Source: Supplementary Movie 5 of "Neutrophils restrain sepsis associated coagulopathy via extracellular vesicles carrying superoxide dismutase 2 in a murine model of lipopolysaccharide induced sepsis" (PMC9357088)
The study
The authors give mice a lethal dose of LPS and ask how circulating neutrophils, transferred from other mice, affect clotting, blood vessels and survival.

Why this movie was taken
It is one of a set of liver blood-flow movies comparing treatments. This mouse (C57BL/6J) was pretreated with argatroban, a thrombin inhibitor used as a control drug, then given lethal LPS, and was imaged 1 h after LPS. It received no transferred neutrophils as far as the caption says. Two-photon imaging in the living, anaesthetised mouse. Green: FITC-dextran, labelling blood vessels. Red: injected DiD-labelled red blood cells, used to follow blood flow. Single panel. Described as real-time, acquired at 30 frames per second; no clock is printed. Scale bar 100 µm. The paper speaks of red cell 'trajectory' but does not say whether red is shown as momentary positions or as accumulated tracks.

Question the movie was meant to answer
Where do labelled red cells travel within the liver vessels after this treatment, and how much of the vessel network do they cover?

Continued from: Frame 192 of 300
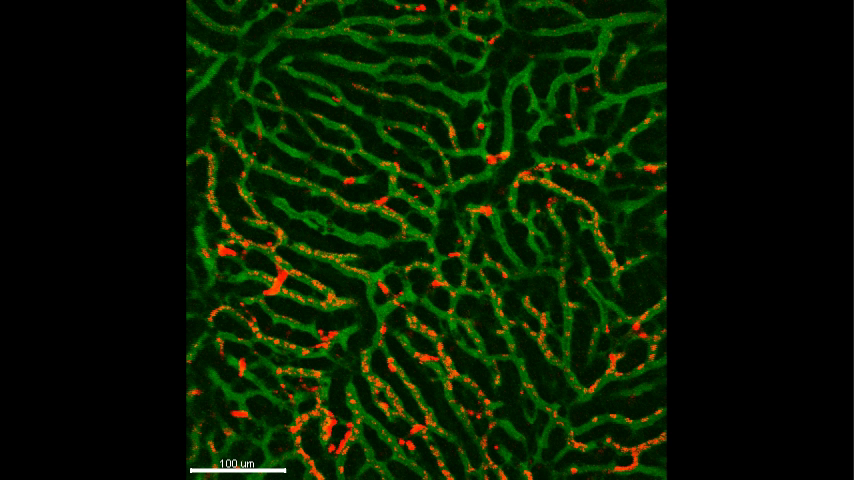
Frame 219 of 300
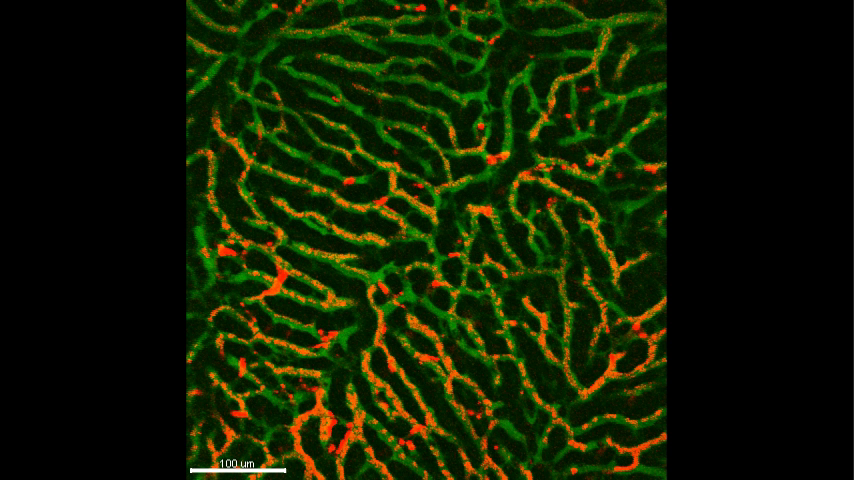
The sinusoids now prove more widely perfused by red cells than the first accumulated map suggested. That map holds unchanged at first, then gives way to a fuller one in which dotted DiD tracks become nearly continuous while the earlier routes remain; marked area rises from roughly a sixth to about two-fifths of the tracer-filled vessels. This fits a longer accumulation period, not a sudden rise in flow, and the stated frame rate can no longer time events.

The mottled sinusoid left of centre, unmarked in the first map, now carries track along most of its length. Red cells therefore did travel it at some time in the recorded period, either before the stall or after a recovery, so the near-stagnation seen live was probably not permanent. A slow cell leaves a denser trail, so density is not flow rate. The curved sinusoid below the junction, the limb descending from the central patch and an upper-right branch also fill in.

Retained patches keep their size, with tracks running past several. The wide upright sinusoid right of centre and some other branches remain sparsely marked. Coverage is broad, as expected without widespread clotting, but crediting argatroban needs the comparison mice.

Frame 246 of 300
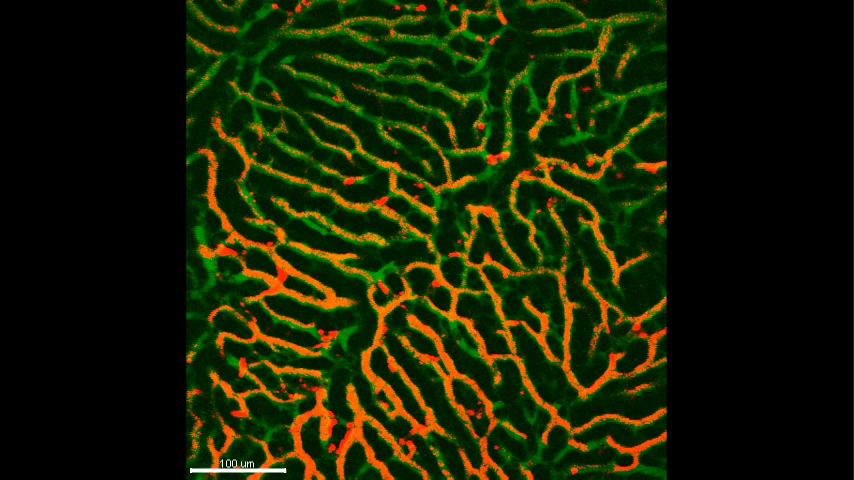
Red cells have now marked more than half of the visible tracer-filled network, including branches that earlier maps left as plasma alone. The previous map holds, then gives way to a fuller one in which dotted DiD tracks fuse into continuous lines and FITC-dextran smooths further. That fits longer accumulation, not a surge in flow.

The clearest gain is at the junction below centre: its arms, largely unmarked before, now form a continuous red cell route. They include the arm that spent about 3 s filled with plasma in the live section before cells returned, so this branch probably receives red cells in intermittent batches. The wide upright sinusoid right of centre also gains a light track, so its earlier sparseness was at least partly undersampling.

The mottled sinusoid densifies less than its neighbours, consistent with interrupted passage. Upper-left branches stay dotted, while a left-edge vessel and a short loop below the junction remain almost unmarked; low red cell entry or vessel depth could explain this. Isolated retained patches have not enlarged, and tracks pass many of them, arguing against widespread blockage.

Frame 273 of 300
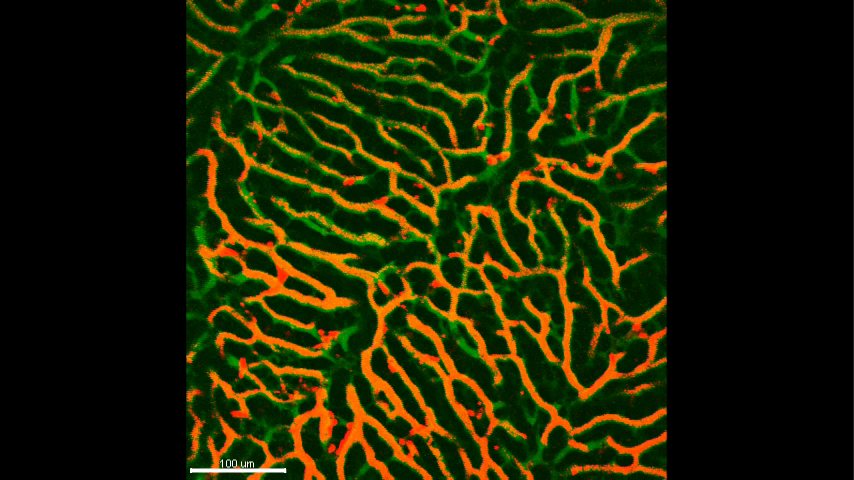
Red cells do reach most of the branches that looked poorly supplied, so much of their apparent sparseness came from how rarely labelled cells entered them. The map holds, then gives way to another, denser one, again best read as longer accumulation. The upright sinusoid right of centre now carries DiD track along its full length, down to the retained patch at its lower end. That patch is no larger, and repeated red cell passage makes a complete plug there unlikely, although tracer without track just beyond it leaves the exit unclear.

Upper-left branches become more continuous, and part of the left-edge vessel that I called almost unmarked now bears track. The mottled sinusoid stays dotted and rich in FITC-dextran, consistent with slow or infrequent red cell entry. A few short segments at upper right remain tracer only; they may be plasma-fed, stalled or leaving the optical section. Perfusion is broad but unequal, with no visible sign of widespread obstruction.

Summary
Liver sinusoids carry blood between hepatocyte plates through a branching mesh, so cells and plasma can divide unequally or bypass a slow segment. One hour after lethal LPS, in this argatroban-treated mouse, FITC-dextran filled a largely continuous network. In the live section (frames 1–191, about 6.3 s at the stated rate, though the true interval may be longer), most DiD-labelled red cells crossed a branch in one view; a few, followed for three to five views, mostly moved about 10–40 µm per view, and those left of centre ran outward from the central junction. One sinusoid left of centre stalled abruptly at frames 48–49, just after a held unlabelled cell broke free; its blood then crept outward, slowing to about 3–6 µm/s, behind cell-free plasma. A sinusoid right of centre slowed at frame 107 and filled with plasma; an arm below centre was plasma-filled from about frame 72 and regained cells near frame 168. Most retained DiD patches stayed, but one piece detached near frame 135. From frame 192 the movie appears to show accumulated positions, filling in stepwise through frame 273; these steps cannot be timed.

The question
Labelled red cells travelled through most visible sinusoids, including routes past many retained patches. Marked area rose from roughly 17% of the tracer-filled vessels (frame 192) to 39% (219), 56% (246) and 68% (273); these values depend on threshold and accumulation time. Measured the same way, the last maps of the companion movies reach about 76% (PBS), 46% (LPS alone) and 72% (LPS with primed neutrophils). Argatroban thus sits nearer the well-perfused mice, as expected if thrombin drives much of the perfusion loss. But this is one field per treatment, and the LPS movie also showed fewer labelled cells per frame, so the movies suggest protection rather than prove it.

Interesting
First, sinusoids stalled suddenly despite thrombin inhibition, and plasma kept entering while red cells were excluded (frames 48–191, 107–191). A leukocyte or red cell caught at a narrow inlet is likely; the stall is clear, the plug unseen. Label neutrophils, platelets and fibrin, and compare stall frequency with and without LPS.

Second, two labelled cells stopped at the same branch mouth (frames 27–45 and 185–191), and during the second stop the sinusoid beyond brightened with plasma. One cell may act as a temporary sieve, making local oxygen supply intermittent. I am moderately confident; fast line scans there could test it.

Third, DiD patches persisted without visibly capturing passing cells, yet one piece left after over 4 s. Some may be red cells loosely caught and others held by Kupffer cells; identity is unknown. Label Kupffer cells (F4/80), and repeat without LPS or after Kupffer cell depletion.

